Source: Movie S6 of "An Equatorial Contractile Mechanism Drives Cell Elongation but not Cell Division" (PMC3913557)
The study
The Ciona notochord is a single file of 40 cells that no longer divide. After the cells have lined up, the notochord lengthens as individual cells change shape. The authors film actin and myosin in living embryos, and disturb actin-binding proteins in notochord cells, to ask what drives this.

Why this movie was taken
The first and last cells (1 and 40) touch only one other notochord cell, whereas all the others have two such neighbours. The movie shows the posterior end of the notochord, with anterior to the left; cell 40 is the last cell, at the right, and cells 35 to 39 lie in front of it. No drug or mutant protein is mentioned. Grey shows a fluorescent probe that binds actin filaments: mCherry-UtrCH according to the figure legend, but lifeact-mEGFP according to the main text. Single panel; each frame is a maximum projection of 14 confocal sections 0.5 µm apart, one every 60 s for about 20 min. Embryo age and lateral scale are not given.

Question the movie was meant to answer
How do cell shape and the distribution and movement of actin in the last cell compare with those in the cells in front of it?

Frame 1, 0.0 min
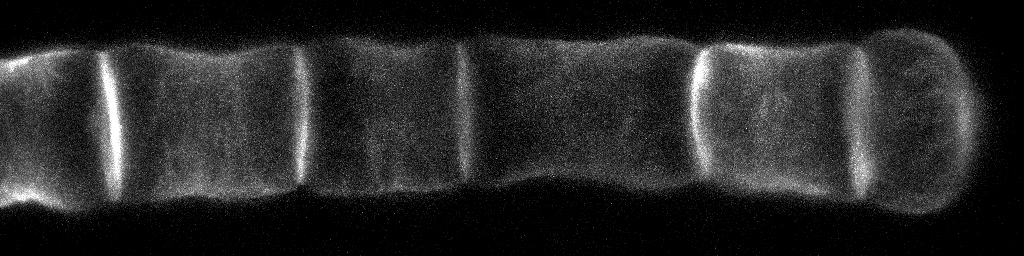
The Ciona notochord is a single-file rod of post-mitotic cells that lengthens the tail as each cell grows longer and narrower at roughly constant volume. Each inner cell is a drum: two end faces adhere to neighbours, and a lateral surface faces the surrounding sheath and tissues. Work on inner notochord cells implicates a contractile actomyosin band around the cell's equator, fed by cortical flow from both sides, which squeezes the girth and pushes the ends apart through an incompressible cytoplasm (PMC4612727). Cell 40 has only one notochord neighbour, so it tests whether this organisation depends on contacts at both ends.

At the start, the cells are already aligned and partly elongated, and cell 38 is the longest. Actin is concentrated at the end-to-end junctions, where two cortices lie together; their unequal brightness probably partly reflects uneven probe expression. Some junctions are bowed, most strongly that between cells 38 and 39, which bulges into cell 38. The lateral cortex dips between junctions, most clearly in cells 36 and 38, and faint transverse actin streaks cross the middle of several cells, leaving sparse zones near the junctions, as expected of a circumferential band. Cell 40 instead bulges beyond its junction with cell 39 as a short dome, with actin along its rounded cortex and enriched at its free posterior pole, but no evident waist or equatorial band. A single frame cannot show flow or active contraction.

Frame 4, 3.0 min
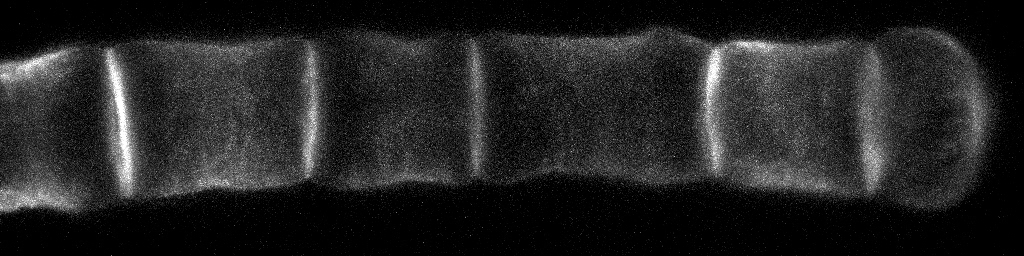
The notochord holds its architecture over these three minutes. The whole visible row, including the free end of cell 40, shifts posteriorly by a similar amount, while individual cell lengths hardly change. Elongation of cells further forward could push this segment back, but tail or embryo drift would look the same, so this is not evidence that these cells lengthened.

Some local mechanics do change. The junction between cells 38 and 39 loses about a third of its bow into cell 38, which suggests that the pressure or cortical tension difference across it eased. Cell 38 sharpens a shoulder just in front of that junction, and the dip in one side of cell 36 becomes shallower, so the lateral surfaces are remodelling rather than steadily constricting. Within cell 36, the transverse actin streaks are not static: relative to its junctions, actin texture behind mid-length drifts forward by about 1% of cell length per minute, and texture in front drifts back more weakly. This is slow convergence on the equator, the flow expected to feed a band.

Cell 40 remains a dome with no waist or persistent equatorial band. Its faint streaks, clearest at 1–2 min, run roughly lengthwise from the free pole into the dome instead of around the girth, so its actin is oriented toward the pole. The general dimming is probably bleaching rather than actin loss.

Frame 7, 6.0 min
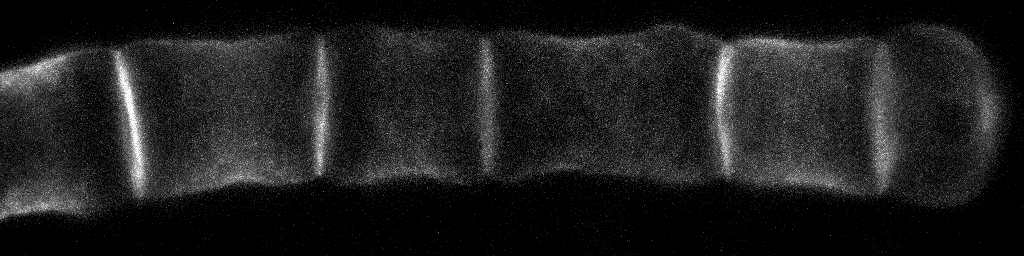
Cell 40 keeps its single-ended organisation, and its polar actin becomes more focused. At 3 min a broad crescent lines its posterior cortex, but by 5–6 min the signal is concentrated in a compact patch at the free pole, about three-quarters as long, while the flanking dome dims. Cortical actin may be drawn toward the pole, or filaments may turn over faster on the flanks. Bleaching could exaggerate the contrast, and over so few frames the texture on the flanks is too faint to choose between them.

The inner cells instead keep actin around their middles, and there the cortex is moving. In cell 36, actin texture on both sides of mid-length keeps converging, by roughly 1% of cell length per minute. Cell 39 shows a weaker convergence and cell 37 a drift mainly from its posterior half, so a shared equatorward flow is likely. One side of cells 36 and 37 dips slightly further inward with actin beside it, which fits equatorial tension but does not demonstrate a contracting ring.

All junctions move posteriorly by a similar amount with cell 40's tip, so measurable elongation remains absent. The junction between cells 38 and 39 still bows into cell 38, almost as much as at 3 min.

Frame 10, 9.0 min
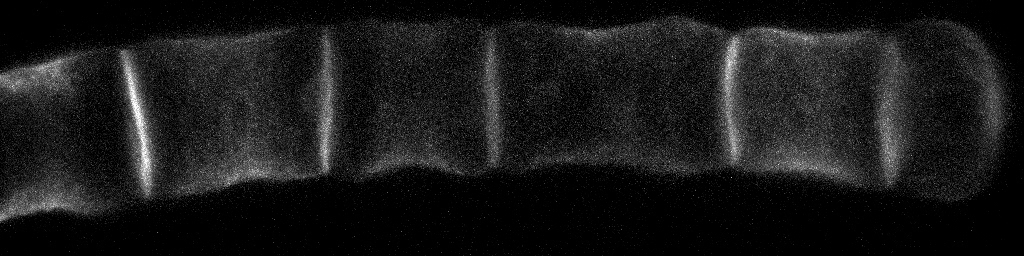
Cell 40 keeps actin at its free pole, but the patch is not a stable focus. By 9 min it has relaxed into a longer crescent along the posterior cortex, so the tightening noted at 6 min now looks like a fluctuation rather than progressive accumulation. Filament turnover or small shifts of the cortex could both cause this. The cell remains a dome, with neither a waist nor an equatorial band.

The row itself bends: between about 5 and 9 min it arches more strongly, with cells 36 to 38 at the crown. Cell 37 changes most clearly among the inner cells in the same minutes: its side on the inside of the bend arches further inward at mid-length by 8–9 min, with actin lining the dip. The opposite side shows no matching indentation, so this is a one-sided inward pull, or a cortex compressed by the bend, rather than an evenly contracting ring. In cell 36, actin texture still converges on mid-length from both halves.

The junction between cells 38 and 39 is still bowed into cell 38, slightly less than at 6 min. Cell lengths barely change as the row continues its slight posterior drift.

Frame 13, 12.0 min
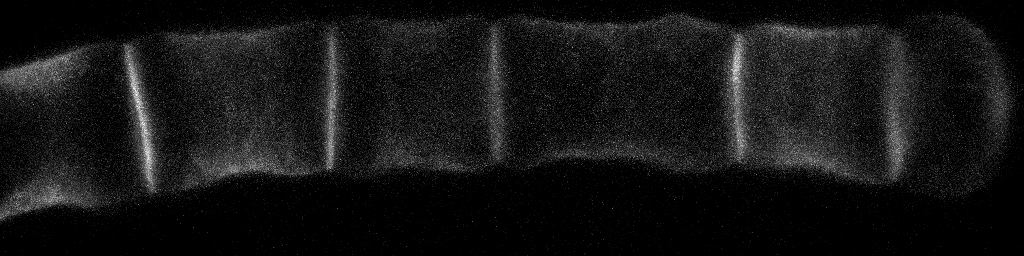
Shallow waists in the inner cells are adjusting independently rather than tightening together. Cell 37's one-sided dip, prominent at 9 min, becomes shallower by 12 min and its lining actin dims, so that inward arch was reversible. Meanwhile, cell 38, already concave on that side, gathers actin along the middle of its concavity from about 11 min, and the deepest point moves closer to mid-length: here actin arrives at an existing dip. In cell 36, the dip on the same side deepens and lateral actin forms a broad mid-length patch, leaving an actin-poor zone beside the junction with cell 35. Flow helps explain this: relative to the junctions, actin texture in both halves of cell 36 still drifts toward the equator by about 0.6–1% of cell length per minute, although local turnover may contribute. Cell 38 shows no comparable convergence.

The junction between cells 38 and 39 straightens gradually, and only about a third of its initial bow remains at 12 min. The junction between cells 36 and 37, which bowed into cell 37 at the start, has straightened too, so force differences are probably easing across more than one contact.

Cell 40 remains a dome with a diffuse polar crescent and no waist. The junctions and tip shift posteriorly together, with no clear elongation, while general dimming still fits bleaching.

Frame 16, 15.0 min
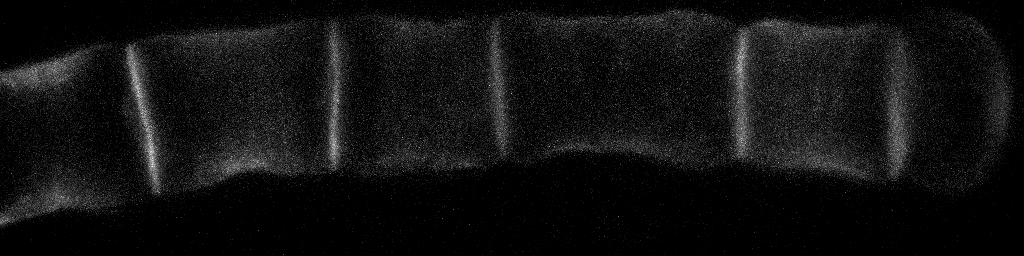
The inner cells keep their lateral actin organised around mid-length, while cell 40 still has no counterpart to it. In cell 36, the broad lateral patch becomes more compact beside the deepest part of its dip by 14–15 min, and the actin-poor zone next to cell 35 persists. Actin haze also spans the middle of cells 36 and 39, as it has throughout, as expected if part of a circumferential belt lies within the projected sections. Texture in cell 36 still drifts toward the equator, which would help focus the patch, with turnover a possible partner. Cell 38 retains its one-sided concavity and lining actin. Cell 37's former dip is gone, and the opposite side now dips slightly instead, so its inward pull moves around the girth rather than tightening as a ring.

The junction between cells 38 and 39 has straightened further and is nearly flat. The junction between cells 37 and 38 tilts slightly as one edge moves posteriorly, suggesting uneven force around its rim.

Cell 40 remains a waistless dome. Its polar crescent fades in absolute terms but keeps its share of the row's dimming signal, and it briefly tightens at 14 min before broadening again. Its tip hardly moves while the more anterior junctions creep slightly posteriorly, so there is still no measurable elongation.

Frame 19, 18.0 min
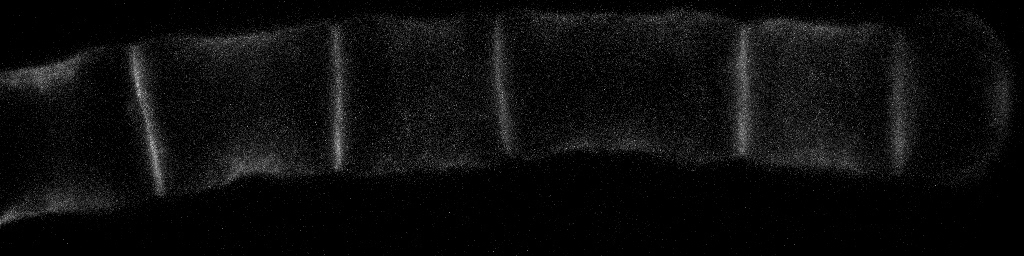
The inner cells keep their actin at mid-length with little further shape change, so this looks like maintenance of an existing organisation rather than a visible squeeze. In cell 36, lateral actin still sits beside the dip, with actin-poor shoulders toward both junctions. Cell 35 shows the same zone of sparse lateral actin in front of its posterior junction. Cell 38 keeps its one-sided concavity while its lining becomes fainter and patchier, from bleaching, filament turnover or both. In cells 36 and 39, the actin texture behind mid-length still drifts forward toward the equator, but drift from the front halves is no longer clear in the fading signal.

The junctions between cells 35 and 36 and between cells 38 and 39, bowed in opposite directions at the start, are now almost straight, consistent with easing force differences along the row. The junction between cells 37 and 38 goes the other way: it tilts a little further and bows faintly into cell 37.

Cell 40 remains a waistless dome, and its polar actin tightens again into a compact patch at 17–18 min as the flanks fade, though bleaching may exaggerate this. The inner junctions creep posteriorly while its tip stays almost still, but the differences are too small to establish shortening of cell 40 or elongation of the row.

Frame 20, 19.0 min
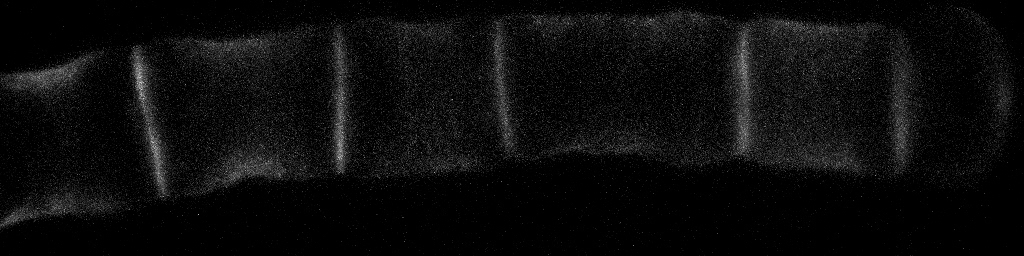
The row changes little in this last minute, which supports maintenance of an existing pattern rather than an active change of shape. The junctions between cells 35 and 36 and between cells 38 and 39 stay nearly straight. Actin still lines the dips on the sides of cells 35 and 36, with sparse zones beside their shared junction, and cell 38 keeps its faintly lined concavity.

Cell 40 ends as it began, a waistless dome, with its remaining cortical actin in a faint compact patch at its free pole. Over the 19 minutes, the inner cells favour mid-length lateral actin, though often unevenly around the girth, while cell 40 favours its pole. Motion partly matches: actin converges slowly on mid-length in cell 36 and, less completely, in cells 37 and 39, and texture on one flank of cell 40 drifts weakly toward the pole. A plausible reading is that contacts at both ends help direct actin to the equator, and that with one contact it runs to the opposite, free end. The movie does not test this causally, and no clear elongation could be established.

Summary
The Ciona notochord lengthens as its post-mitotic cells become longer and narrower. Work on inner cells attributes this to an equatorial actomyosin band, fed by cortical flow, that squeezes the girth (PMC4612727).

Here cells 35–39 keep strong actin at their shared junctions and weaker lateral actin that tends to sit near mid-length, often beside a shallow dip, with transverse streaks across the middle of several cells. These waists adjust separately: cell 37's one-sided dip peaks at 8–10 min and is gone by 15 min, when its opposite side dips slightly; cell 38, concave from the start, gains actin along that concavity from about 11 min; and cell 36's dip deepens until about 14 min as its patch compacts. The junction between cells 38 and 39 starts bowed into cell 38, loses about two-thirds of its bow by 12 min and is straight by 17 min. The row arches further, mainly between 5 and 9 min.

Cell 40 stays a waistless dome. Its polar actin narrows to a patch at 5–6 min, spreads into a crescent by 9 min, and tightens again at 14 and 17–19 min. All junctions and the tip move posteriorly by similar amounts over 19 min; the path along the junctions grows by at most about 1%, part of which could come from straightening junctions, so elongation is not established. General dimming is probably bleaching.

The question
Shape and distribution differ clearly: cell 40 is a dome without a waist or persistent equatorial band, and its actin is enriched at the free posterior pole throughout (0, 6, 12 and 19 min). Its faint streaks run lengthwise from the pole (clearest at 1–2 min). Inner cells are drums with transverse streaks and mid-length lateral actin, clearest in cell 36 at 12–19 min and cell 38 at 12–15 min, though uneven around the girth.

Movement is partly answered. Relative to its junctions, cell 36's actin texture converges on mid-length from both sides, at about 0.6% of cell length per minute from the front and 1% from the back. Cells 37 and 39 show this mainly from the back half, and cell 38 not detectably. In cell 40, texture on one flank drifts weakly toward the pole; the other flank is inconclusive. So equatorward flow in at least one inner cell is well supported, and poleward flow in cell 40 is suggestive. Turnover may also shape both patterns. Dependence on neighbour contact is not tested.

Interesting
First, the row's gentle arch deepens, mostly between 5 and 9 min and more slowly to about 15 min. Cell 37's dip forms on the concave side during the fast phase, and the clearest late dips, in cells 36 and 38, lie on that side too. Bending may concentrate cortical actin there, or uneven contraction may help bend the row. The association is moderately clear, its cause unknown. Laser-cutting the cortex on each side, or bending the tail gently, would separate these.

Second, three junctions straighten from opposite bows: 38/39 from bulging into cell 38, and 35/36 and 36/37 from bulging posteriorly. The rims keep their spacing far better than the bowed centres, so pressure or cortical tension differences may have equalised. The straightening is clear, the mechanism uncertain. Ablating either cell's lateral cortex and tracking junction curvature would test it.

Third, the junction between cells 39 and 40 looks broader and more diffuse than the others, especially at the start, and cell 40 bulges just beyond it. Cell 40's contact face might carry a different actin organisation, but a tilted or curved junction would broaden in projection. Confidence is low. Three-dimensional reconstruction, with the probe expressed in only one of the two cells, would decide.

